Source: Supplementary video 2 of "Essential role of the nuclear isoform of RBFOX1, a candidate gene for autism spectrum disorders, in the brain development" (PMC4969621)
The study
The authors use in utero electroporation to reduce Rbfox1-iso1, a neuronal mRNA-splicing factor, in cells lining the ventricular zone of mouse embryos, and then examine the position, shape and function of the resulting cortical neurons.

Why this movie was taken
It is the knockdown half of a pair; Supplementary video 1 is the control. Embryos received an EGFP plasmid plus the RNAi vector pSuper-mRbfox1-iso1#1 at E14.5. Coronal slices (250 µm thick) were cut at E16.5, cultured and filmed by confocal microscopy. Green is EGFP, which fills electroporated cells and shows their shape; other cells are unlabelled. The field covers the upper intermediate zone and lower cortical plate. Single panel, merged from about 10 focal planes (~50 µm). Frames were taken every 8 to 15 min for 24 h; the exact interval is not given, and no clock or scale bar is visible. White arrowheads mark individual cells, but their meaning is not stated for this movie. Slice orientation is also not stated.

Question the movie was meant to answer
How do the shape and position of neurons with reduced Rbfox1-iso1 change over time in this region?

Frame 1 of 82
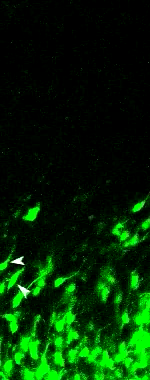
These EGFP-filled cells are young cortical neurons, daughters of ventricular-zone progenitors that took up the reporter and the Rbfox1-iso1 RNAi vector at E14.5. Normally such neurons pass through a multipolar stage, then become bipolar, extend a leading process toward the pia and climb along radial glial fibres into the cortical plate. The soma advances in steps, as microtubule and actomyosin forces pull the nucleus into the leading process. Rbfox1-iso1 regulates splicing in the nucleus, so its loss could alter many transcripts needed for polarity, adhesion or motility; the movie tests whether shape change or advance suffers.

About two days after electroporation, most labelled neurons are still crowded together, probably in the upper intermediate zone, with only a few scouts ahead. The unlabelled territory beyond them is probably cortical plate, full of cells that EGFP does not reveal. Several neurons near the front, including the arrowed ones, are already spindle-shaped, and some carry a thin process slanting toward that territory, so bipolar polarity is not abolished in these cells. Others look rounded or irregular, though merged focal planes blur crowded outlines. One frame cannot show whether any cell is stalled, and the distribution alone cannot be blamed on knockdown without the control.

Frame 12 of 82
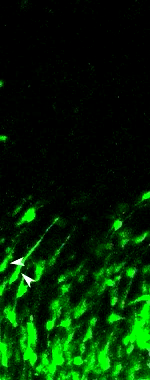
The knocked-down neurons are extending processes much faster than they are moving their somata. A thin, straight process becomes prominent by frame 10 and stretches several soma lengths toward the probable cortical plate. It lines up with the lower arrowed neuron, although the arrowhead hides the join, and that soma creeps only slightly forward. The upper arrowed neuron and the bulky scout hardly advance. Leading-process growth and nuclear advance are partly separable steps, so this could be a normal pause before the nucleus is pulled forward or an early sign of weak coupling.

Movement is not abolished. The neuron just behind the arrowed pair advances by up to a soma length, drawing out a thin trailing process, and one front neuron also moves ahead. Deeper, a two-lobed neuron rounds up and then elongates, suggesting that shape remodelling continues. The small labelled profiles appearing far ahead enter from the side, so they are not evidence that this group has climbed there.

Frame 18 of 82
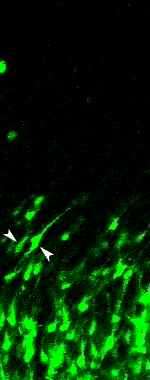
The lower arrowed neuron now brings its nucleus and soma up into the leading process, so the long process seen earlier does belong to it. Its soma enters the process base by frame 14, stretches out, then becomes compact and angular, ending nearly three soma lengths ahead with a thin trailing process behind. The leading tip gains less ground than the soma. This favours a normal pause over weak coupling in this cell, so its nuclear-pulling machinery, probably dynein and actomyosin, still works.

The profile at the upper arrowhead also ends nearly two soma lengths ahead, but at frame 15 it consists of two bodies and only the front one remains at frame 16, so this may be a soma drawn forward or a second neuron taking over the arrowhead. The neuron just behind the pair carries short forked front processes while it hesitates, then loses them, becomes spindle-shaped and moves forward, as if settling on a single leading process. Other cells differ: one front neuron advances early, then rounds up and stops, and another beside the pair barely moves. The bulky scout separates into two bodies, probably overlapping neurons. Knockdown strength in these cells is unknown.

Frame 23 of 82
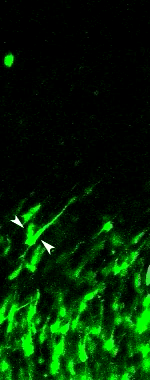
The lower arrowed neuron has gone back to its resting phase: the soma stays almost where its last jump left it, while the leading process thickens and lengthens, its faint tip reaching further toward the probable cortical plate. This extend-then-pull alternation is typical of saltatory bipolar migration. The upper arrowed neuron moves out of phase, climbing roughly a soma length by frame 20 and then stopping alongside. The V shape they now form is probably two overlapping cells in merged planes, not one branched neuron.

Deeper, another neuron shows the pulling phase starting: its leading process thickens, then by frame 23 the cell body stretches into it as two lobes, leaving a thin tail. The nucleus is probably squeezing forward, though EGFP does not mark it. A pear-shaped neighbour keeps its soma in place but throws a thin process sideways, reaching about two soma lengths within frames 21–22 and ending near the first cell's process. Such lateral probing suggests a leading direction not yet fixed, unless a crossing process from another cell lies over it. The isolated front neuron and the front pair beyond the arrowed cells make no headway. So stepping persists but is uneven; whether pauses are abnormally long needs the control.

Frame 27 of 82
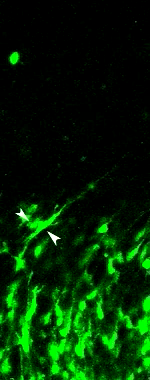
The lower arrowed neuron goes through another pulling phase. Its soma stretches into the thickened process base by frame 24, then regains a compact spindle shape about one soma length ahead, drawing out a trailing process. A swelling far along the leading process barely moves meanwhile, so the soma is closing on it while the distal process stays extended, probably anchored by adhesion. Two such cycles show that soma advance can recur in this labelled cell. By frames 26–27 it also bears short side processes near the leading-process base, probably filopodia or small branches.

The upper arrowed neuron behaves differently: it separates from the V by frame 24, supporting the two-cell reading, then rounds up and gains little ground without an obvious leading process. Just behind them, a spindle-shaped neuron becomes triangular and then several-pointed, as though its bipolar shape were unstable, though an overlapping neighbour may contribute. The isolated front neuron also rounds up without advancing. Motility is therefore strikingly uneven, but attributing it to knockdown needs the control.

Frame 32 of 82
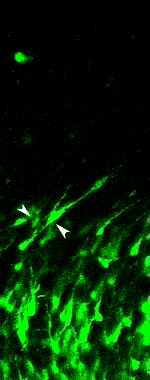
The lower arrowed neuron continues to advance while remodelling its front. Its soma moves forward by about one soma length, almost all of it after frame 29, and the swelling far along its leading process grows into a spindle and moves ahead too. My earlier picture of a soma closing on an anchored swelling therefore no longer holds. The swelling may be transported cytoplasm or a second neuron sharing the same track. A side process beside the soma lengthens by frames 31–32, so the front may be branching, unless it belongs to an overlapping cell.

Behind it, a neuron separates from a compact neighbour by frame 29 and climbs along the line of the trailing process, perhaps using the same radial fibre. The upper arrowed neuron dims without advancing, possibly leaving the imaged depth.

The isolated front neuron changes from rounded to spindle-shaped and extends a long leading process, yet its soma stays put. Its earlier rounding was thus reversible: it can repolarise, but nuclear advance has not followed yet.

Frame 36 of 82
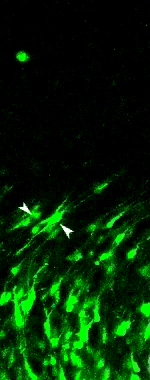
The isolated front neuron now completes the step it had delayed: its soma moves about one soma length into the leading process by frame 36, so its long pause was recoverable. A neuron behind it elongates and climbs as well. The follower on the lower arrowed cell's track advances mostly by frame 34, then halts just behind that soma, trailing a thin process.

The lower arrowed neuron stays put and bears several short front processes. Its link to the distal spindle fades while the spindle holds position with its own thin leading process, which favours a second neuron over transported cytoplasm, although a thinned process or lost focus could do the same. The upper arrowed neuron remains irregular and makes no headway.

Deeper, a V-shaped neuron resolves its branching: one arm thickens as cytoplasm, probably with the nucleus, enters it, while the other fades. That second arm may instead be a neighbour's trailing process. Nearby, another neuron extends a bent leading process with little soma advance.

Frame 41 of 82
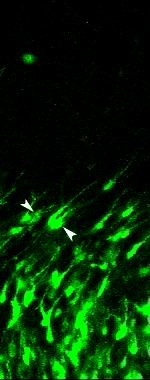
The lower arrowed neuron is not taking another step. Its soma gains no ground and two or more stout front processes persist. The follower closes in on it and its thin tail disappears, so by frame 41 the rounded body is probably two overlapping neurons, and the fork cannot be assigned to one cell. A long thin process now runs beside the distal spindle, which moves ahead with its own leading process; this strengthens the two-neuron reading.

The isolated front neuron advances about another soma length, while a dim, rounded neighbour becomes spindle-shaped with a long leading process. The upper arrowed neuron stays irregular and stalled.

Deeper, a neuron keeps a forked front while its soma shortens toward the branch point, as if the nucleus has not committed to either branch. A rounded cell behind it elongates by frame 41 in line with one arm, which may therefore be its own leading process. Stepping and repolarisation continue, but unevenly.

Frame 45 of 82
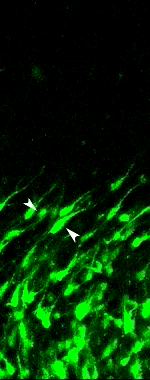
The crowded pair at the lower arrowhead now separates, confirming two neurons. From frame 42 to 43 one soma moves up a stout front process, and by frame 45 two spindle-shaped cells lie staggered along neighbouring tracks, each with its own leading process. The earlier fork was therefore probably mostly two bipolar cells' processes rather than one branched neuron, though after the overlap I cannot say which cell is the original arrowed one. The stalled "upper" profile also resolves into two bodies, one with a thin leading process; overlap probably exaggerated its irregular shape, but neither clearly advances.

Deeper, the forked neuron and the cell behind it converge: the rear body shortens upward while one arm thins, leaving a broad mass with several short protrusions by frame 45. This could be a multipolar-like shape or overlap. A neighbour sprouts a second front process by frame 44, while the two-lobed neuron above stretches its soma into one leading process. The foremost neuron gains less than a soma length, so progress remains uneven.

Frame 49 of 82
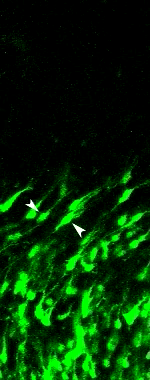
The front neurons are stepping again, while several cells behind them keep remodelling without net advance. At the lower arrowhead, the rear soma enters the base of its leading process, mainly between frames 47 and 48. Its blunt rear tapers into a trailing process, consistent with the nucleus being pulled forward and the rear following. The front ends of this pair now splay into several fine strands, probably short branches or filopodia, though the two cells' processes lie side by side. The neuron behind the foremost cell climbs about one soma length, and a dim cell between the arrowed groups also moves ahead. The upper arrowed pair stays put.

Deeper, the two-lobed neuron finishes drawing its soma into one leading process by frame 48, then pauses. A neighbour bearing several short processes forms a V by frame 48; one arm then becomes a separate body, favouring overlapping neurons over branch selection. The forked neuron deeper still keeps two arms and does not advance, so unresolved polarity may be holding it back.

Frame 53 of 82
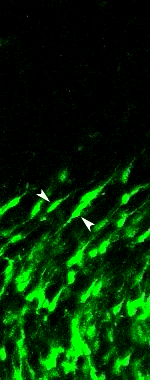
Both upper arrowed neurons end their long pause, so they were not permanently stalled. The arrowed cell first extends a clear leading process by frame 50, then its soma shifts forward by about a soma length and becomes spindle-shaped. It leaves a small bright bead behind, perhaps a remnant of its rear or trailing process. Its neighbour becomes two-lobed at frames 51–52, then forms a spindle further ahead by frame 53. That sequence suggests the nucleus squeezing into the leading process before the rear follows, so nuclear pulling still works here.

At the lower arrowhead, both somata advance and the rear one overlaps its partner again. The splayed front strands give way to a single taper, so any side branches were short-lived. The dim neuron between the groups climbs early, then rounds up, while the foremost neuron stays put.

Deeper, the two-armed profile separates into an irregular body and a spindle with its own leading process. Overlap therefore probably explains much of its fork, weakening my idea of unresolved polarity.

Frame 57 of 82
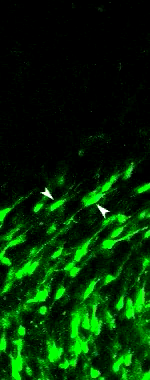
The lower arrowed neurons step forward out of phase. The front cell's leading process reaches out by frame 54 with a small terminal swelling, possibly a growth cone. Its soma then advances along that path, and by frame 57 a slim spindle sits close behind the foremost neuron. The rear soma follows by roughly one soma length, mainly in frames 54–55, then becomes compact with a blunt, slightly forked front. The upper arrowed pair pauses again after its step, and its companion becomes rounder.

Deeper, a spindle moves about one soma length by frame 55 as its leading process shortens, then rests with a thin tail, consistent with the soma moving into the process. The irregular neuron beside it loses its bulbous side arm, which thins into a tail as the main body fills out; probably a lagging lobe is drawn in, though an overlapping cell could mimic this. A small round body exposed beneath it by frame 54 stays put without processes; a rounded neuron or a dying cell are both possible.

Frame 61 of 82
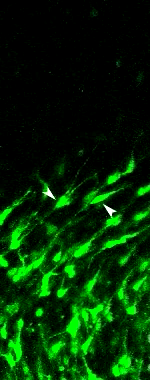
The clearest step this interval comes from a deeper, wedge-shaped neuron. Its cytoplasm bends into the leading process at frame 58, and by frame 59 the soma re-forms about one and a half soma lengths ahead. That speed fits nuclear pulling along a process already in place. A neuron nearer the front also draws its soma into its long process, becoming a long spindle. A side process visible at frames 59–60 is gone by frame 61.

The broad body at the lower arrowhead resolves into a bright spindle with its own leading process and a dimmer neighbour. The upper arrowed neuron gains less than a soma length but fans out fine front processes, probably sampling possible paths.

Deeper, the irregular neuron points a thick, forked process toward the cortical plate, while another rounds up and then sprouts a short process. A crowded group changes from an X to a Y shape, either multipolar remodelling or overlap. The isolated round body remains static, leaving its identity open.

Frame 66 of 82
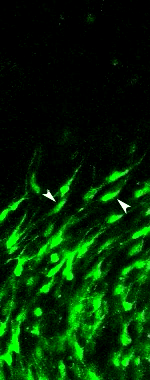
The upper arrowed neuron replaces its fan of fine processes with one long leading process by frame 62, and the cell body then stretches into it. By frame 66 two bodies lie in line, the front one carrying that process. A neuron may be squeezing its nucleus forward, but two overlapping neurons separating looks more likely, so the earlier fan may not have come from one cell. The companion advances little but lengthens its leading process. The lower arrowed neuron only creeps.

The long spindle behind the lower arrowed group completes its step, advancing more than one soma length and drawing out a thin, beaded trailing process. Deeper, the small rounded neuron that had just sprouted a short process stretches into it at frame 63 and by frame 64 lies about one soma length ahead, again consistent with nuclear pulling. It ends pressed against a two-lobed body, so the triangle and thick front process that appear there by frames 65–66 probably come from overlapping neurons rather than one cell repolarising.

The irregular neuron with the thick, forked process separates at frames 62–63 into two bodies. The front one keeps the fork, then lengthens toward the cortical plate and joins its neighbour in a Y-shaped outline by frame 66; the rear one stays behind with its own thin process. The earlier fork and bulky body were therefore probably two overlapping neurons, though a dividing cell cannot be excluded.

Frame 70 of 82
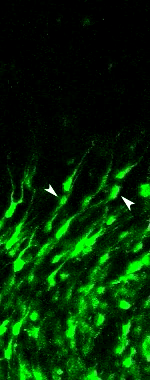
The deep Y-shaped group now resolves, mostly as overlap: its rounded rear leg draws upward by frame 67, and at least two elongated neurons then lie side by side with separate front processes. Such a fast advance fits nuclear pulling along established processes. Deeper, another neuron stretches out at frame 68, then becomes compact about one soma length ahead.

At the upper arrowhead, the front body lengthens its process but hardly advances, while the rear body shrinks to a small swelling on a thin strand. Cytoplasm moving forward within one cell would explain this, so my preference for two neurons is weaker. The lower arrowed soma becomes compact, with little net advance.

Among the left-hand neurons, one selects an upright leading process as its sideways process largely disappears, yet its soma stays put. Another seems to fork, though one arm may be a neighbour's tail. A rounded cell beside the former Y becomes spindle-shaped, probably repolarising.

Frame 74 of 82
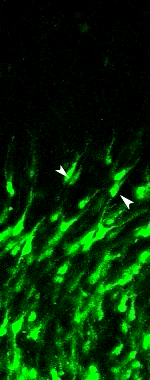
Two left-hand neurons now choose one branch of a forked leading process and move their somata into it. The upper one holds two arms through frame 71. One arm thins at frame 72 as the soma enters the other, and by frame 74 the cell is a compact spindle more than one soma length ahead, leaving a small bead behind. I earlier suspected a neighbour's tail, but this coordinated loss favours a true branch. Below it, another neuron sprouts a side branch at frame 71, loses it by frame 73 and advances about one soma length, drawing out a trailing process. Both cells can therefore resolve branching and couple it to nuclear pulling.

At the upper arrowhead, the rear swelling catches up by frame 71 and two spindles then lie side by side, which restores my two-neuron reading. A dim neuron passes the lower arrowed group early, while that group barely moves. Deeper, the former Y group advances and forks at its front; many other deep cells remain nearly in place.

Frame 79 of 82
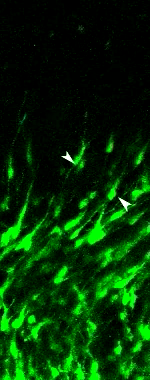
The front neurons take another round of uneven steps. The leading cell of the lower arrowed pair jumps ahead at frame 77, then continues to about one and a half soma lengths, probably as its nucleus is pulled along the process already in place. Its arrowed partner creeps, becoming wedge-shaped with a clear leading process. The upper arrowed neuron becomes two-lobed at frame 76 and re-forms about a soma length ahead; its companion follows. On the left, the front neuron also advances, and a very long thin process appears ahead of it by frames 78–79, probably its own.

A dim neuron between the arrowed groups develops a separate swelling in its leading process by frames 78–79 while its soma waits. In other migrating neurons, such a dilation precedes nuclear entry, but overlap could mimic it.

The former Y group loses its sideways arm by frame 76 and draws its rear bodies into a broad mass, yet keeps a branched upright process and hardly advances. The two stout left-hand neurons also hold long processes without stepping.

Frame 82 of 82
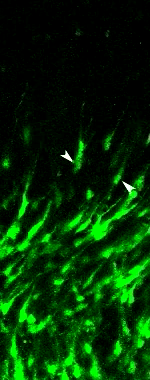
The dim neuron between the arrowed groups completes its two-stage step: its soma stretches toward the swelling in its leading process by frame 80, and only one compact body remains at the swelling by frame 81. That supports my dilation reading over overlap, with the nucleus probably drawn forward into it, though EGFP does not mark the nucleus.

The lower arrowed neuron advances about one soma length, mostly at frame 81, narrowing into a spindle with a thin tail. The upper arrowed profiles line up but gain little. On the left, the two stout neurons end their pause: one separates forward from a neighbouring body, and the other becomes elongated and two-lobed. The front neuron there rounds up, leaving ownership of the very long process uncertain.

The former Y group stays put and turns spiky as its upright process bends and extends a thin side strand, resembling multipolar remodelling, though overlap remains possible.

The movie thus ends with bipolar stepping preserved in many cells but a small collective climb: since frame 1 the leading edge of the labelled cells has gained only three to four soma lengths, and most neurons still lie behind. In the companion control movie, over 79 frames, the leading edge gains about 18 soma lengths and bipolar neurons fill the territory ahead. Entry into the probable cortical plate therefore looks delayed after knockdown, without motility being lost, although each movie is one slice.

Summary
Young cortical neurons migrate by extending a leading process, then drawing the nucleus and soma into it. Here EGFP shows the process and soma; the nucleus, motors and radial fibres are inferred. Frame 1 is about two days after electroporation, with most labelled cells crowded behind a few scouts. The stated 8–15 min intervals would make 82 frames about 11–20 h, not 24 h, so I time events by frame.

The lower arrowed neuron extended a long process by frame 10, jumped nearly three soma lengths by frame 18, rested, and stepped again at frames 24–27 and 29–32. Later overlap makes its identity uncertain. The upper arrowed neuron paused from about frames 27 to 49, then stepped by frame 53. Deeper neurons stepped out of phase, often within one or two frames, while others reshaped in place. By frame 82 many cells were slender and aligned toward the probable cortical plate, but the leading edge had gained only three to four soma lengths and most labelled cells still lay behind.

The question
In shape, labelled neurons alternate between rounded, forked and spindle forms; many become bipolar, with leading processes and thin trailing ones (compare frames 1, 49, 66 and 82). Several apparent forks were overlapping cells, and rounded or splayed forms also occur in the control movie, so no shape here is clearly specific to knockdown. A deep group does stay branched and nearly stationary at frames 74–82.

In position, somata advance in jumps of one to three soma lengths (frames 12–18, 50–53, 58–59 and 71–74) separated by long waits. The control movie, of 79 frames, differs strongly. Its leading edge climbs about 18 soma lengths and bipolar neurons fill the territory ahead. Its two arrowed cells advance toward the pia about three times faster per frame than the arrowed cells here. Judged by their arrowheads, the knockdown cells stay within one soma length for up to 15–19 frames (frames 30–49, 32–47 and 64–80), against at most 11 in the control. Here the leading cells do not pull away from the deeper mass, whereas in the control that gap grows about fourfold, which uniform slice drift cannot explain. Knockdown therefore did not abolish polarity or stepping, but this pair supports slower, more interrupted entry into the cortical plate, leaving neurons stranded near the border. The limits are one slice of each, unstated frame intervals, unknown knockdown level per cell, and no rescue.

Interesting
First, long pauses are reversible: the isolated front neuron stalls, rounds, repolarises and steps by frame 36. Soma advance may wait on a switch separate from process growth, and knockdown may lengthen that wait. The same design with the cytoplasmic isoform knocked down also gave normal multipolar-to-bipolar change but stranded neurons, with a longer nucleus-to-centrosome distance (PMC4617638). I am fairly sure of the behaviour, not its cause. Pause lengths could be compared across many control, knockdown and RNAi-resistant rescue cells, with nuclear and centrosome markers and Rbfox1 staining afterward.

Second, two neurons lose one branch as their somata enter the other (frames 71–74). Nuclear or centrosomal commitment may help retract the loser, or retraction may come first. I am moderately sure, because other apparent forks proved to be overlapping cells. Sparse labelling, unmerged focal planes and centrosome imaging would show the order.

Third, a follower climbs along another neuron's trailing process and halts behind its soma (frames 29–36). They may share a radial fibre, and the leader may obstruct the follower. I have low confidence. Two-colour sparse labelling with marked radial glia, and ablating leaders, would test this.

